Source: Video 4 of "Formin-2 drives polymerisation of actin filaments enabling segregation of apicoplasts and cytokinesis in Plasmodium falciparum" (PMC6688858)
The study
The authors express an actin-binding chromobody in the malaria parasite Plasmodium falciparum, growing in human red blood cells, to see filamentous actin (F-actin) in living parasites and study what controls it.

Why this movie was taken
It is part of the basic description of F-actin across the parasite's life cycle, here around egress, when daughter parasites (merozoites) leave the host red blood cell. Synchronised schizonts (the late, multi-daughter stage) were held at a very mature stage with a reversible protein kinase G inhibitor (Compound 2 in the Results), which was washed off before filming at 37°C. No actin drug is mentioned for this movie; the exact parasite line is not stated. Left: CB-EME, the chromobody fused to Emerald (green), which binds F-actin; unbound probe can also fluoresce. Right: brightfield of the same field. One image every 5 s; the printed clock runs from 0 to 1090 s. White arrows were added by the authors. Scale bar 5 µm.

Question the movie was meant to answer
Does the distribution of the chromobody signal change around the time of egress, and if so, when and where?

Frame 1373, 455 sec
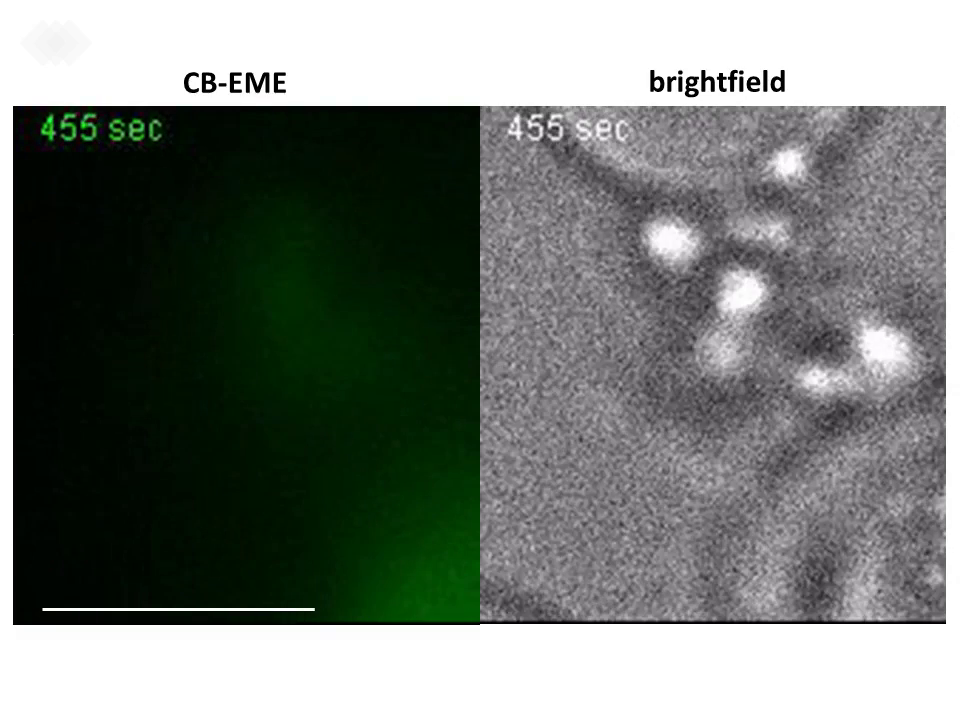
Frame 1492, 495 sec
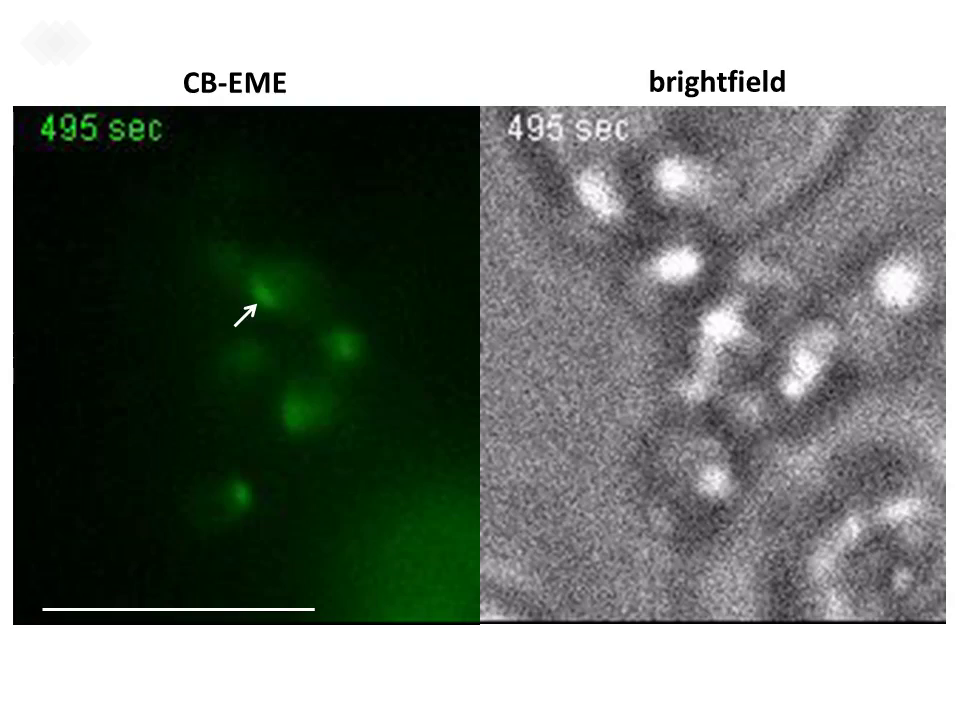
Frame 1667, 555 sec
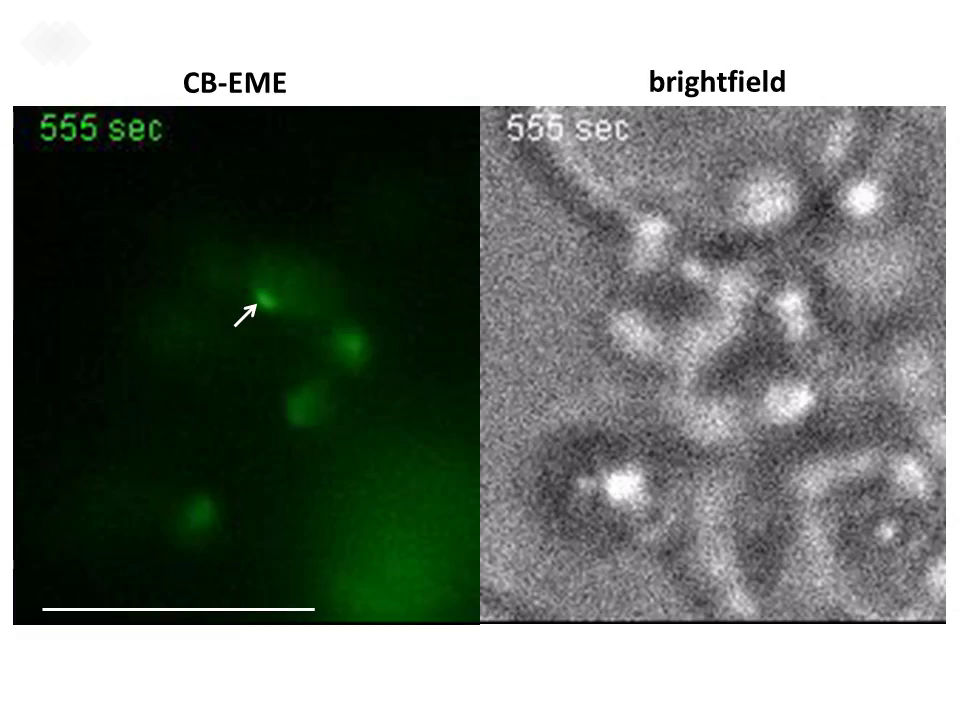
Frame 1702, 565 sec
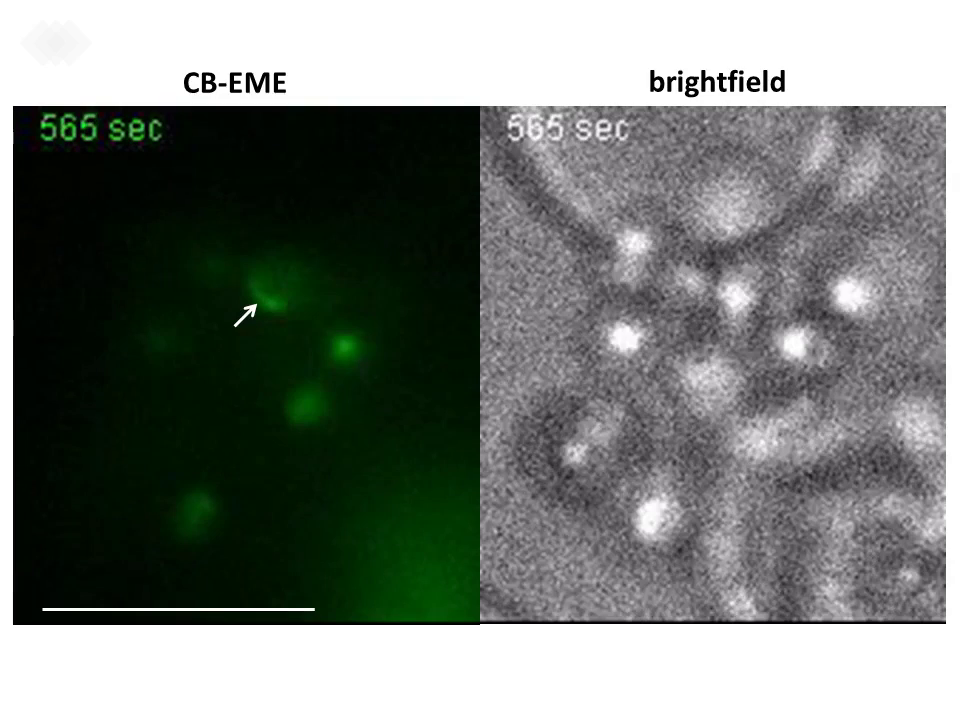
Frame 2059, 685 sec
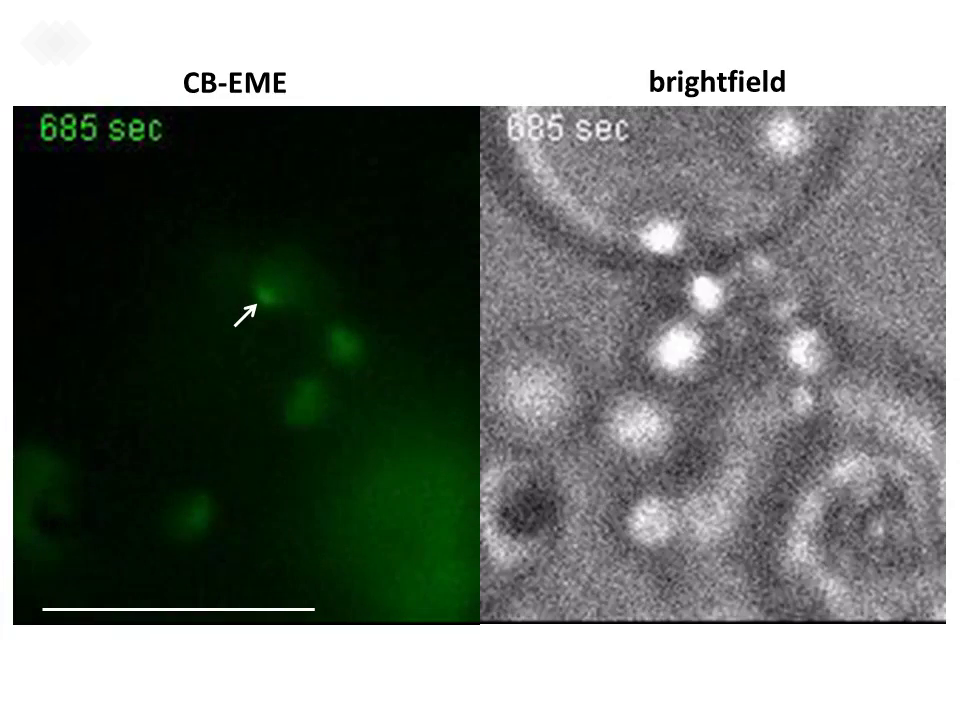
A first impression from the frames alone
Chromobody switches from broad filling to a concentration at one side of several freed merozoites within about a minute of egress. Frames: up to 420 s the daughters are broad patches of signal, each roughly merozoite-sized. By 465-495 s several separate merozoites each carry a focus narrower than the cell, off-centre, with a dimmer body beside it, and this persists to 685 s and beyond. Established: parasite actin filaments are typically short and unstable, and the motor used for invasion needs actin. Inference: actin assembles or gathers at one pole around release, without any actin drug mentioned. Alternatives are unbound probe excluded from the nucleus and crowded into one end, or polarity that was masked by packing before egress.

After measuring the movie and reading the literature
Actin probe gathers into spots after egress
When malaria daughter cells burst out of one red cell, a fluorescent actin probe that had looked spread out appears as a small spot in all four daughters we could follow, clearly off-centre in two of them; the authors report this from this same movie and support it with an actin drug.

What this movie cannot test comes first: it has no apical marker, no inert fluorescent control and no depth. It shows where the probe lies in one plane, in one rupturing schizont.

Within that limit, the core of the observation holds. As the daughters leave, broad patches of actin probe give way to small spots. All 4 of 4 freed merozoites that I tracked carry a narrow focus, and bright maxima fall from a median 1.60 µm before egress to 0.66 µm afterwards. The spots last for minutes. 'At one side' is weaker: the focus is robustly off-centre in 2 of 4, ambiguous in one and nearly central in one.

Several measurements count against a switch to polarity. Eccentricity is no greater after egress than among maxima before it; core-to-body contrast does not separate them; the peaks do not brighten. Narrow maxima are already there at 435-445 s, with the daughters still clustered, and focus then fails until about 460 s. What changes is width and the emptiness around the spot, and packed neighbours could fill that space. Repacking the freed cells computationally broadened their foci to 0.76-0.90 µm with a sharp layer in view, short of 1.60 µm, but to 2.11 µm when every layer was blurred. Pigment edges of 0.27-0.41 µm argue against gross defocus earlier. Unmasking therefore remains a serious rival for the abruptness.

That the spot is apical filamentous actin rests on other data. Figure 1D of the paper uses this same cell, gives 56 ± 9% of 260 merozoites with polar signal, and shows filled merozoites under cytochalasin D; Figure 1E places the probe beside RON4. Figure 6F shows that Formin-2 is not needed. Later papers report the same apical spot lost with cytochalasin D or MMV291 (PMC10128974) and on Formin-1 deletion (PMC10439200). Free probe crowded by the nucleus explains these poorly.

The finding is the authors' own, in the video title, a Results section and Figure 1D. The supplements and model figure I viewed add no egress data, and neither other movie I opened shows egress. What is left is whether accumulation starts at rupture or is only revealed by it; one event with a focus gap cannot say. As a discovery it scores low.

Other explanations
1. Polarity already present, masked by packing and haze (about 0.4 as the main reason for the abruptness here). For: foci narrow as soon as the cluster loosens at 435 s; offset unchanged; intact schizonts already contain an F-actin network with bright parts around the food vacuole (Figure 2 supplement 1); packing the freed cells computationally widened the median from 0.61 to 0.76 and 0.90 µm with two and three layers, and to 2.11 µm when every layer was blurred. Against: with one sharp layer the simulation stays below the real 1.60 µm, and pigment edges of 0.27-0.41 µm show earlier frames were not grossly defocused. The simulation is crude and does not exclude masking. 2. Unbound probe kept out of the nucleus and crowded to one end (about 0.1 as main cause). For: CytoD merozoites still show nucleus-like holes and one or two uneven fills. Against: otherwise filled, no polar signal with CytoD in any cell by the legend, spot lost without FRM1. The needed inert-Emerald test is not shown for P. falciparum in what I read. 3. Focus, bleaching, display scaling or repeated frames (under 0.05 as whole cause): a focus gap and bleaching are real, but the spots stay with individual cells for minutes. 4. Viewing angle contributes: may explain the nearly central focus in 1 of 4; not testable without an axis marker.

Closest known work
Nearest: PMC6688858 (opened, source): same movie, same claim, with CytoD and RON4 evidence; nothing is left as new except an unresolved detail of timing. PMC10128974 (opened): same chromobody-Emerald reporter after Compound 2 release; apical punctum turns uniform with CytD and MMV291; differs in scoring images of egressed merozoites rather than a time-lapse. PMC10439200 (opened): another actin chromobody-GFP, apical puncta lost on FRM1 deletion; differs in identifying the formin. PMC3289632 (opened): fixed antibody work, pellicular and apical actin in free zoites and an actin ring at the junction; no live egress. PMC5557482 (opened): actin-1 knockout, filamentous actin near the junction of invading merozoites; no live probe at egress in the passages read. PMC6372287 (search result only, not opened): Toxoplasma FRM1-driven F-actin flux.

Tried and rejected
Field-wide sharpness rejected after 480 s because the authors' arrow dominates; re-measured with the arrow masked. One script failed and gave no numbers. Eccentricity as the before/after measure came out against the claim. Core-to-body ratio did not separate before from after. Net brightening not found. Gross defocus before egress tested with the pigment edge and not supported. Videos 3 and 8 show no egress; Video 3 shows filament-like signal in DMSO and diffuse signal in CytoD schizonts.

